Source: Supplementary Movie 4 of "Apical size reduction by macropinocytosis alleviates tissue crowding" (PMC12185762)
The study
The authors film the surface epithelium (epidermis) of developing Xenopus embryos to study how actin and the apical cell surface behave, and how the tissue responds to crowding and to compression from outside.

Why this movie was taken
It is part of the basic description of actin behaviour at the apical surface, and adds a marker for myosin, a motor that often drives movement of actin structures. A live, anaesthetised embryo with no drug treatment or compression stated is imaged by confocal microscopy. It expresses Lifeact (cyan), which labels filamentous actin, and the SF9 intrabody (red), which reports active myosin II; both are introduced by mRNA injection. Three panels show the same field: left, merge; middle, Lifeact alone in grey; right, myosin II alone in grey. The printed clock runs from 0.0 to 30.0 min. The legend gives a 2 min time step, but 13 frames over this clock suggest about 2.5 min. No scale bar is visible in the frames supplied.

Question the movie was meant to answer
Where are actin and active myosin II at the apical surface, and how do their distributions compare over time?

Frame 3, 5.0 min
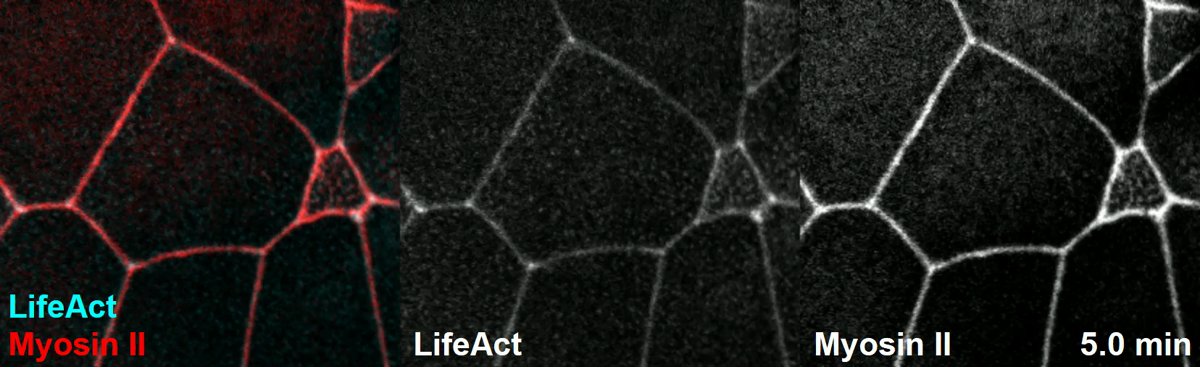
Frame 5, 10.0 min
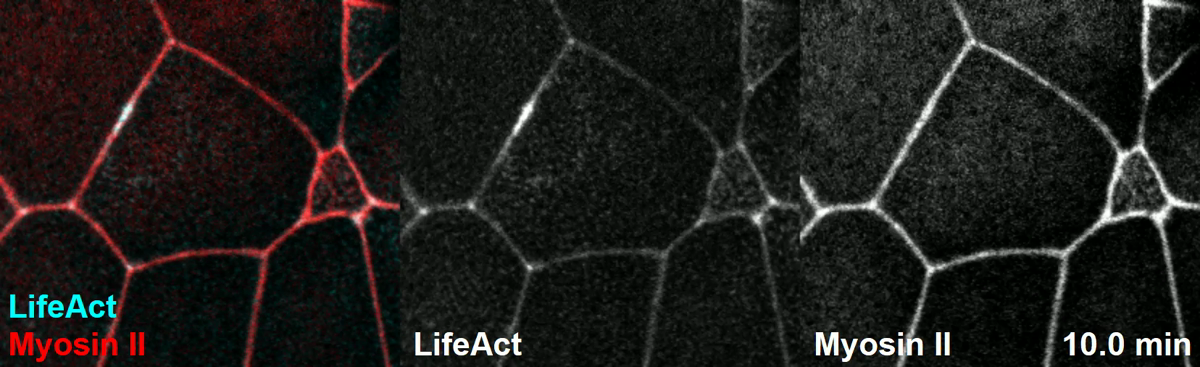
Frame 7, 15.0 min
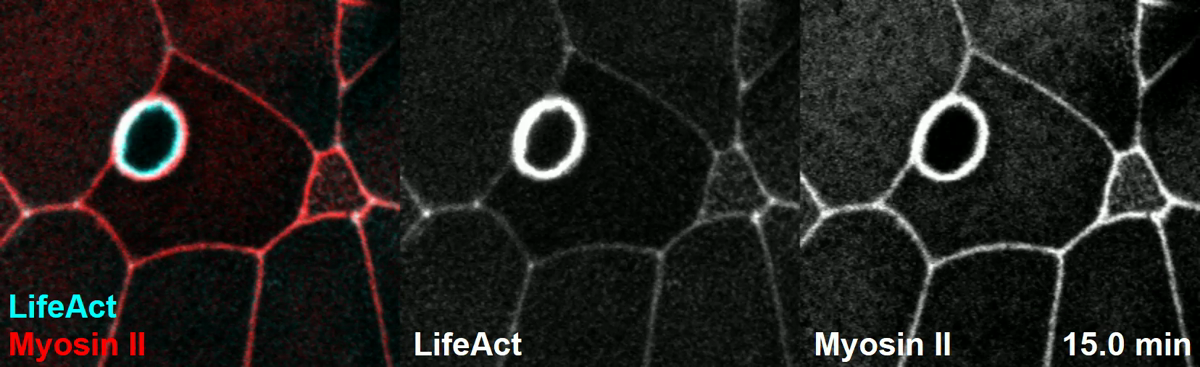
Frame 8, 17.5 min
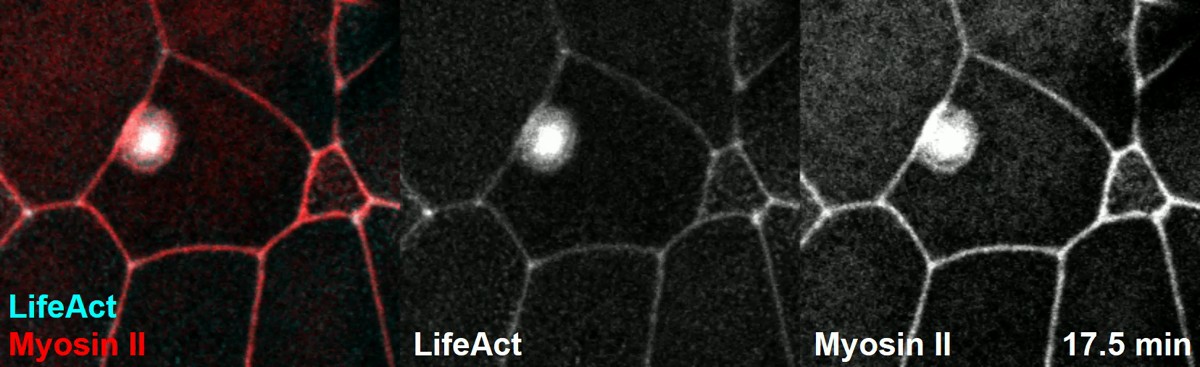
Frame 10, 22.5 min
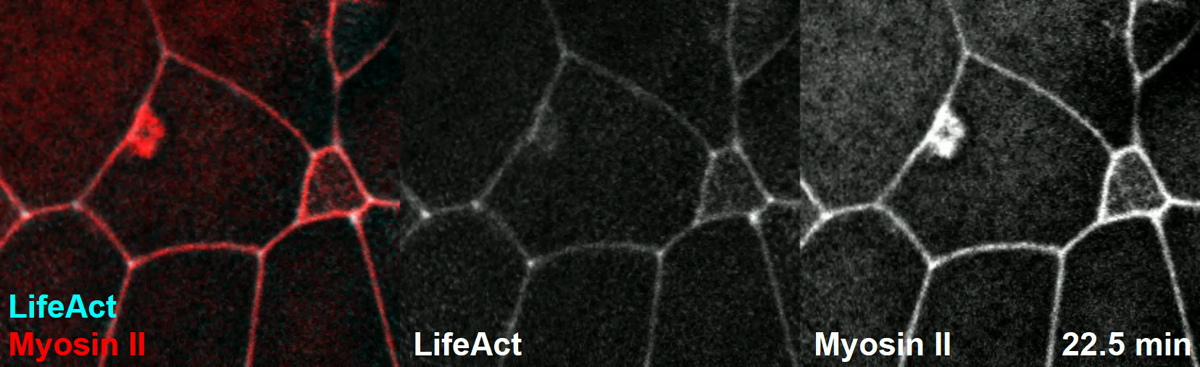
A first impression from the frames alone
F-actin rises and falls before active myosin II, leaving a nearly actin-free myosin remnant. Seen: at 10 min Lifeact peaks locally on the border with no comparable new SF9 peak. At 15 and 17.5 min both markers are intense. At 20 min the Lifeact core has collapsed to a smudge while SF9 still fills a compact disc, which is patchy by 22.5 min. Established: myosin II filaments normally bind F-actin, so a dense myosin body with little visible actin is unexpected. Inference: slow motor deactivation, a condensed myosin aggregate, or filaments Lifeact cannot bind. The offset could act as a delayed negative feedback that ends the event.

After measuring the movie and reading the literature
Active myosin outlasts actin after a cell's gulp
In the one complete fluid-gulping event filmed with both markers on a frog embryo's skin, actin brightens and collapses first, while the signal for active myosin rises later and fades over about ten minutes on a patch that still holds some actin.

Skin cells of the Xenopus embryo raise circular actin ruffles that close and swallow medium. Movie 4 shows one such event complete, with markers for actin and active myosin II, and a second that is cut off. The first reader proposed that actin leads and leaves behind a myosin body almost without actin. The order is there in the single complete event; the actin-free remnant is not.

The decisive limit comes first: everything about myosin timing rests on 1 of 1 event sampled every 2.5 min, with clipped pixels at the peak in both channels, and no other movie carries the myosin marker.

At 10 min a stretch of border rises from 1.22 to 2.63 times the rest of that border in Lifeact, while SF9 stays at 1.24 to 1.22 and is not clipped. Both markers then form the ring, with myosin outside. By 20 min summed Lifeact is near baseline, but SF9 takes until about 25-27.5 min. Junctional Lifeact is stable, so bleaching is not the cause.

The remnant looks empty because Lifeact is displayed dimly. Away from the border it has about twice the Lifeact of nearby cortex, level from 20 to 30 min, while SF9 falls about sevenfold; bleed-through would have fallen too. Against a simple shared network, the fine textures of the channels do not match above chance at 20-22.5 min; they do at 25-30 min.

Actin collapse itself is ordinary. In Movie 3, nine of ten new dextran vesicles followed a Lifeact burst, and in nine of nine Lifeact was below 0.4 of its peak when the vesicle appeared, the largest drop falling in that frame (4) or one frame earlier (5). Movie 2 shows the plug vanish in about 2 min.

I favour rapid removal of ruffle actin with slower loss of the myosin signal from a site with sparse actin. Slow release of the SF9-3xGFP probe, or signal around internalised membrane (Fig. 1i), remains possible. Cause and function, including negative feedback, are untested; Blebbistatin shows only that myosin is needed.

The paper reports the spatial offset at peak and not the timing (Fig. 1j,k). The nearest paper I opened shows actin before myosin on contracting secretory vesicles within seconds; another places myosin II behind the actin rim of phagocytic cups. What is left as new is a myosin signal that outlasts the actin ruffle by about 5-10 min in one epithelial event. Faster films with tagged light chain and a second actin probe would decide it.

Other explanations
1. Reporter persistence: SF9-3xGFP (Methods) comes off or is cleared slowly after myosin stops. Fits the smooth decay; no test here separates it from real persistence. About 20-25%, and compatible with the same staging.
2. SF9 held in crumpled internalised membrane or around the new vesicle. For: Fig. 1i shows a membrane blob with little Lifeact at 12 min, and the two textures do not match at 20-22.5 min. Against: the patch adjoins the border and textures match at 25-30 min. About 10%.
3. Actin-free myosin condensate, or filaments Lifeact cannot bind. Against: Lifeact is at about half the junction excess throughout. The absence of a fine match at 20-22.5 min means a partly separate myosin mass above sparse actin is not excluded. Strict form under 5%.
4. Display or depth artefact. Scaling exaggerates the contrast (junctions: SF9 98-162, Lifeact 41-65) but cannot create opposite time courses. A depth difference between actin and myosin cannot be excluded without z data. About 5%.
5. Myosin as delayed negative feedback that ends the event: untested. Blebbistatin loses the events (Fig. 1l), showing a positive requirement, which neither proves nor excludes feedback.

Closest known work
Nearest opened: PMC4359923. On fused lamellar bodies in lung cells, the actin coat forms at 7.4 s and myosin light chain arrives at 15.5 s; cofilin-driven depolymerisation is needed for full contraction. Same: actin first, myosin second, actin loss during contraction. Differs: exocytosis, seconds; the passages I read describe no myosin remnant and say actin stays until compression is complete.
PMC8585483 (opened): macrophage phagocytic cups; myosin II ring behind the actin rim, contributing to closure. Same: segregation and closure. Differs: phagocytosis; no post-closure remnant in passages read.
PMC12185762 (source, opened): spatial offset at ruffle peak only.
Not opened: PMC9206115 (abstract; RGA-3/4 chases Rho waves in frog and starfish) and PMC7614961 (abstract; Dictyostelium cup closure).
Left as new: in one epithelial macropinocytic event, the myosin signal outlasts the ruffle actin by about 5-10 min. Ten searches found no report of this; only open papers were reachable.

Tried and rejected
First remnant mask included border pixels and overstated Lifeact (0.75-0.95 of junction); replaced. Broad Lifeact-SF9 correlation (0.71-0.87) is mostly remnant against surround; the high-pass test is not above chance at 20-22.5 min. My first reading that Movie 3 Lifeact falls mostly in the same frame as dextran appears was too strong: a fuller count gives 4 of 9 same frame, 5 of 9 one frame before. Worry that clipping hid an SF9 onset rise: tested, not the case. Bleed-through rejected; drift and bleaching rejected; merge panel also clipped. One script crashed partway and was rerun.

